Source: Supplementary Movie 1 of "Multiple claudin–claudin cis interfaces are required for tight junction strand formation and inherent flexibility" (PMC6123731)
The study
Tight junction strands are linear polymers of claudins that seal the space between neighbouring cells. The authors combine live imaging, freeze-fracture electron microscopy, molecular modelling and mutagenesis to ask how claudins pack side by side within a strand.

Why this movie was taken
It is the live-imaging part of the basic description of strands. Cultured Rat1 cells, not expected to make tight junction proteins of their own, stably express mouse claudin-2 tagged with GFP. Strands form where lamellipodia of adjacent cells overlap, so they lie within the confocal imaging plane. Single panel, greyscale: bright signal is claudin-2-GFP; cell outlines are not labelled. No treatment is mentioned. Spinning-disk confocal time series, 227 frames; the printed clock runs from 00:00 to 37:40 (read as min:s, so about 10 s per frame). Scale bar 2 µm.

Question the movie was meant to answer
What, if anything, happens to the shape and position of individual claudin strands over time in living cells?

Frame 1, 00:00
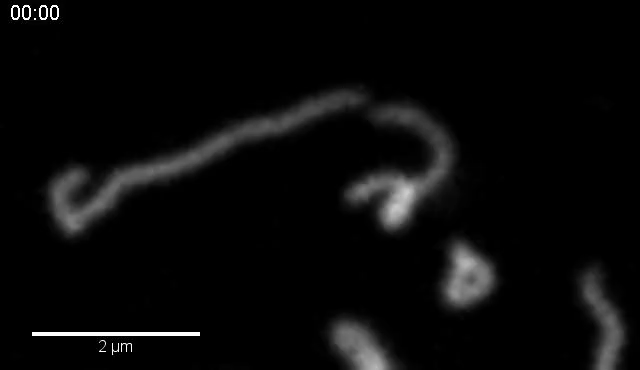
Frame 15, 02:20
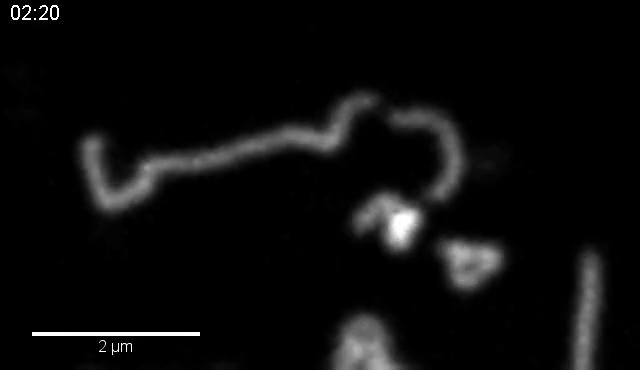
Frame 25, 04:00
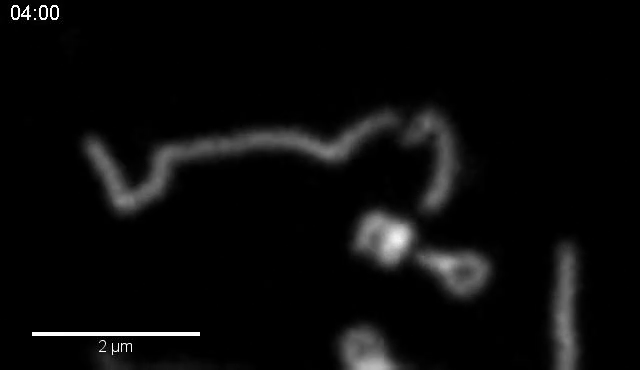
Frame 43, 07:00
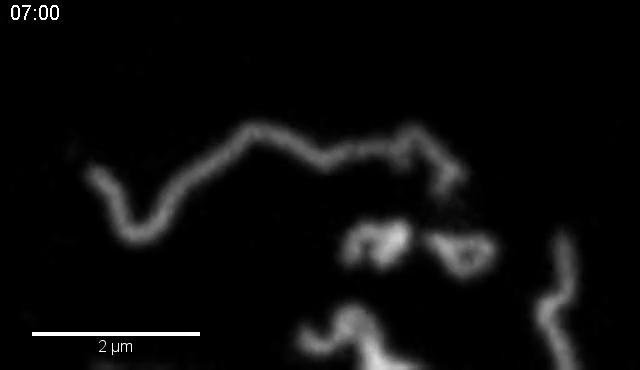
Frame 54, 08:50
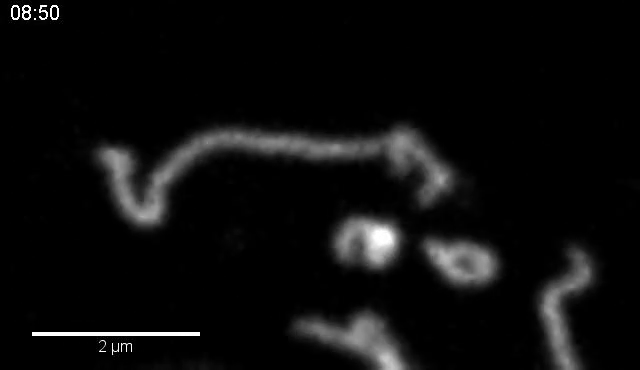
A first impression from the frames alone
Separate strand fragments converge, so the strand-bearing membrane may be contracting. The notes treat the motions as local and mixed, but the contact sheets also show a net trend. By eye, the distance from the long strand's free tip to the lone strand's upper end falls from roughly 6 µm to under 4 µm. The loop moves toward the long strand, and the forked strand comes in from outside the field. The joins, crowding and crumpling develop during this convergence. Inference: the lamellipodial overlap may shrink or flow inward, collecting fragments and raising the rate of encounters and buckling. Strand assembly into a network could then depend partly on membrane convergence, not only on claudin affinity.

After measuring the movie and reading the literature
Some junction strands converge while others move away
In one 38-minute movie of artificial tight junction strands, the two main strands drew about 2.8 micrometres closer while at least one other piece was carried away, and the unlabelled movie cannot say whether the membrane beneath was shrinking.

The test that matters cannot be run: the movie has no membrane, cell-edge or actin label, the field is cropped, and there is no second movie. Whether the overlap between the two cells contracts therefore stays open. What can be checked is how the claudin strands move, in one field.

The central measurement holds. The free tip of the long strand and the upper end of the lone strand approach from 6.24 to 3.47 µm, and an automatic track agrees to frame 202, beyond its own variation. The lone strand makes about four fifths of this approach. The loop and the late-entering strand also move left and upward. In the first 90 frames 9 of 10 landmark pairs shorten and none lengthens clearly; over the whole movie 7 of 10 shorten, 1 is unchanged and 2 lengthen.

It is not a whole-field convergence. The hook travels the other way, about 1 µm right and 1.9 µm down, and pinches off the loop around frames 196-204. The forked strand at the bottom shifts down and right, dims and disappears by frame 111, though defocus or shrinkage could explain its loss. The main approach is also nearly flat in frames 90-165, while the hook and loop merge, so this one join does not follow the convergence rate.

Area estimates conflict. With all five landmarks the late deformation (frames 150-227) preserves area, 1.87-fold by 0.53-fold. Without the hook the ratio is 0.64, and all four triangles of the other landmarks shrink. Adding the late-entering strand raises the ratio to 1.42, or 0.95 without the hook. Early area loss is large (0.36) but changes sign when one landmark is left out. My evidence against contraction thus rests mainly on one object.

I favour individual dragging of strands by non-uniform cell or membrane motion (about 45%) over local contraction or inflow (about 30%); the late crumpling of two strands keeps the latter alive. Transport itself is inferred, because speckles were too weak to separate movement from growth at tips.

The source paper uses this movie for bending of a single strand, and Fig. 1a crops out the other fragments. The supplementary captions, Supplementary Fig. 1 and the movie description add nothing on convergence. A review reports that claudin-2 strands in Rat-1 cells break and anneal and that patch dynamics depend on ZO-1 and F-actin; the original was unavailable. This is a further, measured example of a known kind of motion. An uncropped recording with both membranes and actin labelled, with and without myosin inhibition, would decide.

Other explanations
1. The overlap contracts or flows inward locally and collects fragments (first reader), about 30%. FOR: 9 of 10 pairs shorten in frames 1-90; all L, R, O, J triangles shrink later; late crumpling of two strands. AGAINST: H moves away; with N included the late area ratio is 0.95-1.92 under leave-one-out for frames 150-227; hull is flat after frame 90; hook and loop merge at about frames 115-135, when L-R is nearly flat, so this 1 join does not follow the convergence rate.
2. Relative sliding or rotation of one cell against the other, about 12%. FOR: R, O and N all move left and up. AGAINST: R-O falls from 1.43 to 0.26 µm, so the group is not rigid.
3. Tip growth, loss or annealing as the main cause of changed end positions, about 8%. FOR: ends can join; speckles unresolved; late contour falls. AGAINST: R-to-kink contour is about constant (2.58 to 2.50 µm) in frames 150-180.
4. Crop or selection as the sole cause, about 5%: it can explain 'entry' of strands, not the L-R decrease.

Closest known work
Nearest opened on this biology: PMC7946388 (review). It summarises Van Itallie et al. 2017: claudin-2 strands in Rat-1 fibroblasts often break and anneal; patch dynamics are constrained by ZO-1 and influenced by F-actin through ZO-1. Same claudin and cell type. Left as new: only a measured directional approach with one opposite-moving piece, in one field. The original (PMC5305259) could not be opened and may already show such motion; nor could Sasaki 2003 (PMC153032).
PMC6123731 (source, opened): same movie, bending only.
PMC9411157 (opened): live STED strand dynamics in COS-7; no convergence measure in passages read.
PMC10970134 (opened): strand flexibility and thermal fluctuation, not fragment transport, in passages read.
PMC11128289 (opened): tight junction-actomyosin background.

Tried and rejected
My first draft called the late deformation area-preserving shear and the contraction reading unsupported. The leave-one-out and triangle tests show this depended on the hook, so I withdrew it to 'cannot tell'. Stage drift or jump: small shifts, and pair distances are immune. Shared motion of L and R: uncorrelated. Speckle kymograph for transport versus growth: uninformative. Long-strand contour loss (4.45 to 3.08 µm): the tracer shortcuts at folds, so not taken as real. Automatic hook-body segmentation failed before frame 212 because it was merged with the other strands. First phase-correlation run failed on an argument, rerun in a check.

